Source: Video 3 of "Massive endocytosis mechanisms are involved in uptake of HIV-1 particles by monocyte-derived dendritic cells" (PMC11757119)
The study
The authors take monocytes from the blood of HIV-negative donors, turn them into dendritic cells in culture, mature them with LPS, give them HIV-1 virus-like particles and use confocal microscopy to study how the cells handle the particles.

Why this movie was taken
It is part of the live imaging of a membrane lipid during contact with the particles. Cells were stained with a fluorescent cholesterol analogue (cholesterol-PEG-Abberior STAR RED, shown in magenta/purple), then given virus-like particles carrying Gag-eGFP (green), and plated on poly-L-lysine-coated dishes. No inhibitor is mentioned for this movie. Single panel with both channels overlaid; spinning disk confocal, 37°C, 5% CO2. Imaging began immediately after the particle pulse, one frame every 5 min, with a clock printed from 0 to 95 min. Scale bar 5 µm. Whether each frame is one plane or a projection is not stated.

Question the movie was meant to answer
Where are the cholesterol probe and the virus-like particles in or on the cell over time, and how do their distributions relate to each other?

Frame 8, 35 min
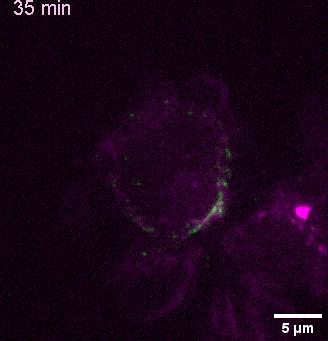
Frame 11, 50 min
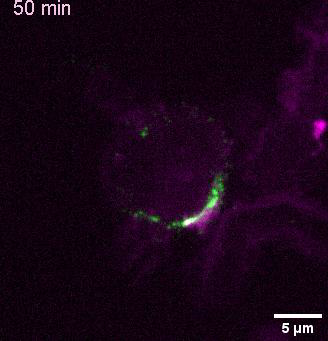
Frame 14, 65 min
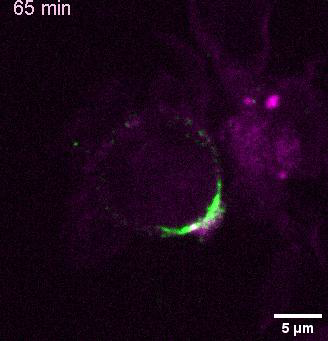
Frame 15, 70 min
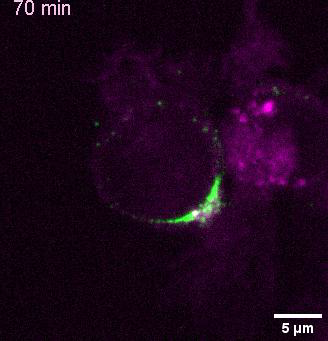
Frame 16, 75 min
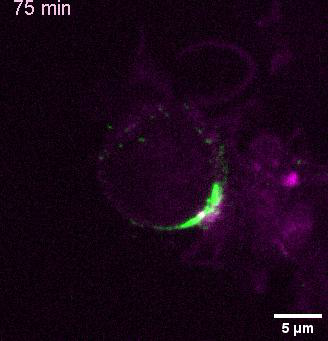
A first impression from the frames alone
Cholesterol-probe membrane builds up outside the particle band, not beneath it. Frames: from about 45 min a probe patch thickens on the outward side of the Gag-eGFP band. The band keeps a smooth inner edge that follows the cell outline. Part of the patch overlaps particles, and part lies farther out to the end. Established knowledge: particles simply bound to an outer surface should lie outside the membrane that holds them. Inference: some particles may sit beneath folded or overlapping membrane, as in a surface-connected pocket whose outer wall is probe-rich. The outer membrane could instead be a neighbour's veil, making a two-cell sandwich. The patch is present at 55 min when no neighbour body is visible, but at 95 min it runs into the neighbour's spot-rich region, so ownership is open.

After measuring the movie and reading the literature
Cholesterol-probe patch overlaps particle cap and spreads outward
On one dendritic cell gathering HIV-like particles into a cap, a cholesterol-probe-rich patch overlaps the cap and reaches slightly farther out, but the excess is near the resolution limit until a neighbouring cell arrives, so the movie cannot tell whose membrane it is or whether it covers particles.

The decisive tests are missing: depth, separate labels for the two cells, bead registration, a surface-access assay and electron microscopy. What follows is one cell in one flat movie.

A dendritic cell gathers virus-like particles into a cap. At the cap's middle the cholesterol probe rises about fivefold between 30 and 55 min. The first reader saw this as membrane building up outside the particles. The build-up is real, but the probe and Gag peaks coincide within 0-0.16 um up to 90 min, so 'outside, not beneath' is not shown. What does differ is the outer edge: the probe reaches farther out than Gag in 12 of 12 frames from 40 to 95 min, under two edge definitions.

How firm that is depends on time. Undoing a one-pixel diagonal channel shift leaves a clear excess, above 0.2 um, in 6 of 12 frames; two pixels leave 3 of 12, at 85-95 min. Rim alignment favours zero shift in 11 of 13 frames, and the paper's separate-channel panels show the same outward wedge by eye. Yet the right flank of the cap shares a small offset in several frames, so a fraction of a pixel to one pixel of error cannot be dismissed. Nor is growth steady: probe in the outer strip rises to 55 units at 45 min, falls to 41 at 60 min, then climbs to 119 at 95 min as a spot-rich neighbour approaches and merges with the patch.

Ownership is therefore open. Among the clearest neighbour-free frames, 45, 55 and 60 min, only 45 min keeps a clear excess after a one-pixel correction. The largest offsets all come with a neighbour at hand, which probably supplies much of the late patch (inference).

Gag also spreads into the outer region, with a dim shoulder from about 45 min. Particles mixed with ruffled or folded membrane fit this best (inference, about 45%). Ruffles are known when mature dendritic cells polarise such particles, and surface-connected pockets are well described. No measurement here shows particles beneath membrane.

The other two movies carry no membrane probe. In Figure 3A, two of three cells have probe along or beyond the cap's outer edge, by eye. The paper reports probe enrichment at the cap and that sac folding raises the signal, but not the radial order. What is left as new is a small radial offset in one cell, and a caution that brighter probe may mean more membrane, or a second cell's membrane, as well as more cholesterol.

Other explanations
1. Neighbour's veil or body against the cap: about 30% as main cause overall, and the likeliest main source of the 75-95 min growth. For: all 3 excesses that survive a 2,2 px correction above 0.2 um occur at 85-95 min with the neighbour close or touching; a veil also comes near at 50 min. Against: the 45 min tail, with no touching neighbour seen in this plane. 
2. Out-of-focus or tilted membrane in a flat image: about 15%. For: z handling is not stated. Against: the patch stays at the cap's middle for 50 min. Not tested. 
3. Small channel offset, compression or saturation: about 10% overall, but it could account for the small excess at 55, 60, 70 and 80 min. For: those fall to 0-0.05 um after a 1,1 px shift, and the right flank shares an offset. Against: rim registration favours zero shift; separate-channel Figure 3C panels show the same outward wedge at 50 and 70 min by eye. 
4. Cholesterol coalescence without extra membrane, or probe in the particles' envelopes: not excluded for the overlapping part, because peaks coincide. Does not explain the outer tail late in the movie. Bright Gag flanks with little probe argue against envelope probe as sole cause.

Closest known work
Nearest, opened by passages: PMC10065798. Same kind of event (particles polarising on mature DCs), with membrane ruffles and constriction; no cholesterol probe and no layer shown over the cap. 
PMC4356592, opened by passages: pocket-like surface-accessible invaginations 0.8-1 um deep in LPS-matured DCs; fixed and later. 
PMC2515344, opened by passages: surface-connected particle pocket shown with impermeable probes. 
PMC5298340 and PMC11925468, opened by passages: Siglec-1-dependent compartments in macrophages; no outward probe patch in the passages read. 
PMC11757119, source, opened: same cell and probe enrichment. 
PMC3751737, search result only: membrane dyes reveal surface-connected compartments in macrophages. 
Left as new: only the radial measurement in one cell, that the probe's outer edge exceeds Gag's. A cell-owned outer layer is not established.

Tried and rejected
Centroid offsets from unstable circle fits replaced by half-maximum edges. Right-flank value at 80 min (2.92 um) rejected: it caught the neighbour. 20-25 min rejected: signal too weak. Cell-outline extrapolation failed to place Gag inside or outside the membrane. My earlier argument that the flanks exclude a channel shift was dropped, because the right flank shares a 0.13-0.36 um offset in several frames. The claim of steady growth of the outer tail was dropped, because the outer strip falls from 55 to 41 between 45 and 60 min. Direct measurement of figure files gave no output, so figures were judged by eye.

